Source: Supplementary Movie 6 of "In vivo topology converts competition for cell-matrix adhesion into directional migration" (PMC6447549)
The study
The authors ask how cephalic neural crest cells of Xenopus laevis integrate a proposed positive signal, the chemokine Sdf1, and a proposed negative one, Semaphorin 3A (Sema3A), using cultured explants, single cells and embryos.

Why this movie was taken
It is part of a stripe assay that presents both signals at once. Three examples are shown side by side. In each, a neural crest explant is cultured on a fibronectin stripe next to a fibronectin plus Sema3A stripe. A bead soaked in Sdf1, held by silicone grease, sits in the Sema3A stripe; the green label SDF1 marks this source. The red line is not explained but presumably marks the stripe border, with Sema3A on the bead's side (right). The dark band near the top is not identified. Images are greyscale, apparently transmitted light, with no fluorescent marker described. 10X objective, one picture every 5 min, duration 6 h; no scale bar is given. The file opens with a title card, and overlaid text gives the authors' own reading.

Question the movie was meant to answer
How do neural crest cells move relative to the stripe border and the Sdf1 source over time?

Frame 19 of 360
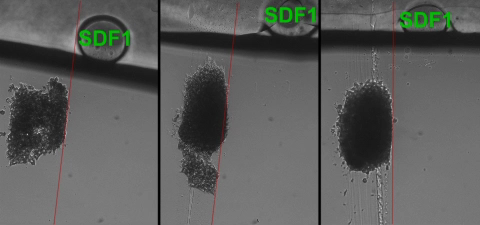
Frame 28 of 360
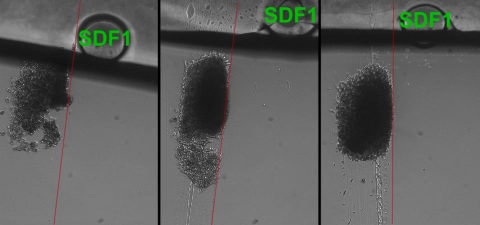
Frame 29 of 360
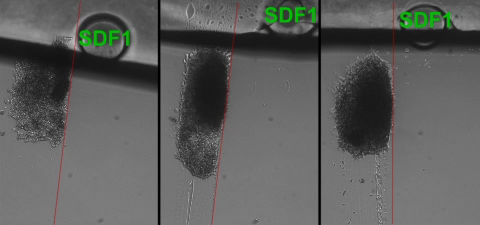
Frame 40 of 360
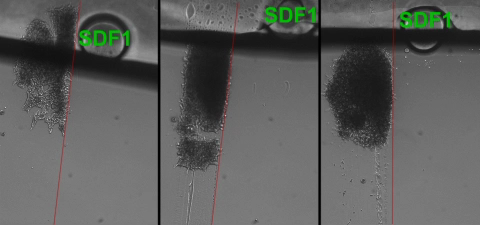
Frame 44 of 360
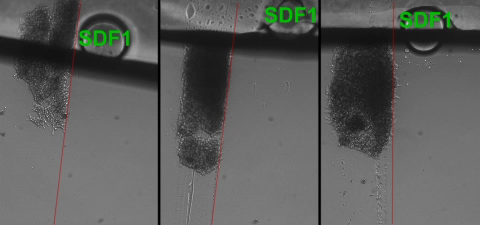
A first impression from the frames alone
Crossing is delayed and begins at similar times in all three explants, whatever their position relative to the bead. Seen: border flanks hold while the groups slide along the line. The first group already lies level with or past its bead by frames 29-40 without entering. Cells or tissue then cross in all three within a short window (third about frame 103, middle and first by about 115-123), although bead distance, explant thickness and position along the border differ. Inference: a simple local threshold of Sdf1 should have let the first group in earliest. A shared clock fits better: accumulated Sdf1 signalling, adaptation to Sema3A, a change in adhesive state, or ageing of the coat. The first bead also shifts around crossing, so a moving source could contribute.

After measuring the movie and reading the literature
Cells wait before crossing toward the attractant
In three of three frog neural crest explants, cells held at a repellent border for about one and a half to two and a half hours before crossing toward an attractant bead; the one explant seen standing beside its bead still waited over an hour, and control explants without the attractant did not cross as a mass.

Untested first: no movie varies the time of bead addition, the age of the stripe or that of the explant, so no cause of the delay is shown.

Seen: all three neural crest explants slide along a Sema3A border and later enter it toward an Sdf1 bead. At about 3.8 min per frame (72 stated pictures in 94 frames, consistent with Suppl. Fig. 4b), entry starts at 1.6-2.0 h in the third explant, 2.1-2.6 h in the middle and 2.3-2.6 h in the first. The last two overlap. The first explant's cells stand beside the bead from frames 34-42 and cross at 116-117, a wait of 65-95 minutes. So the nearest group did not enter first. This is one explant; the other two cannot be scored for it. The frames offered as a repeat are a replay.

A pure clock fits poorly. In Movie 5, three of three Sdf1 explants cross (frames 97, 105, 97) and none of four controls does as a mass, though one control barely touched the border. In the two explants that can be measured, entry spreads away from the bead along the border (rank correlation 0.78-0.97), with the near rows of the middle one starting together. Remote tissue mostly holds, apart from a late 10-11 px bulge in the middle fragment.

A distance rule also fails. The first explant's thin sheet holds 62-99 px from its bead, within the 49-120 px range at which the others enter. Two of the three Movie 5 crossings later recede. Bead motion precedes entry in one explant and follows it in another.

The account I favour, at 45%, is Sdf1 that builds up with time and falls with distance until it overrides Sema3A. Explant readiness with age (25%) and a need for thick cohesive tissue (20%) remain open and may combine with it. Panel selection and start times are unknown, which limits any statement about synchrony.

The source already reports the two phases, says high Sdf1 doses 'eventually override' semaphorin, and says cells cross once in the vicinity of the source. I found no timing there. What is left is small: a wait beside the bead in one explant and outward spread of entry in two. Adding a fixed bead late, to waiting and to freshly plated explants, would separate dose build-up (timed from the bead) from readiness (timed from plating).

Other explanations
1. Readiness of the explant with culture age (loosening, adhesion), permissive together with local Sdf1. For: onsets within about an hour here and 8 frames in Movie 5; nearest explant not first. Against: nothing here separates it, as culture age and bead exposure run together. 25%.
2. Thick cohesive tissue needed. For: dark masses cross, thin sheets and stray cells stay, in 3 of 3 explants; would also explain the first explant's sheet holding at distances where others enter, and the lagging thin ends. Against: the bead-level mass of the first explant also waits. 20%, and may act with the others.
3. Pure clock (coat ageing or adaptation to Sema3A) without Sdf1. Against: 0 of 4 Movie 5 controls cross as a mass; the pictured control of Suppl. Fig. 4a holds to +4 h; remote tissue mostly holds. 4%.
4. Bead movement as trigger: before crossing in 1, after in 1, unmeasured in 1. 3%.
5. Panels chosen or time-aligned by the editor. Start times are not given; the jump at 28-29 does not prove one session. 3% as whole explanation, but it weakens any statement about synchrony.

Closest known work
PMC6447549 (source, opened): the same two phases and late override; no timing found. PMC2913244 (opened, passages): same cells and grease-held Sdf1 beads, attraction without Sema3A. PMC3083402 (opened, passages): SDF1 makes chick sensory growth cones resistant to Sema3A when both are given together for 30 min; antagonism, no border or delay. PMC8714065 (opened, passages): Piezo1 and semaphorins restrain Xenopus crest at Sema regions; no bead timing in the passages read. Left as new: only the length of the wait beside a bead (one explant) and the outward spread of entry (two explants).

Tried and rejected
Frames 171-220 as a repeat: replay. Movie 5 with a fixed brightness threshold gave apparent crossings in controls (for example no-bead at frame 103); the whole image brightens from about frame 95, and the contrast-normalised measure removed them. My first reading that the first explant crosses last: not kept, as its onset range overlaps the middle one's. 'Far cells never cross': narrowed because of the late bulge of the middle fragment. Contact scores in the third panel below y~165 are contaminated by a scratch and not used. Background shift above 0.4 px: none between frames. Middle bead partly hidden, so distances are approximate.

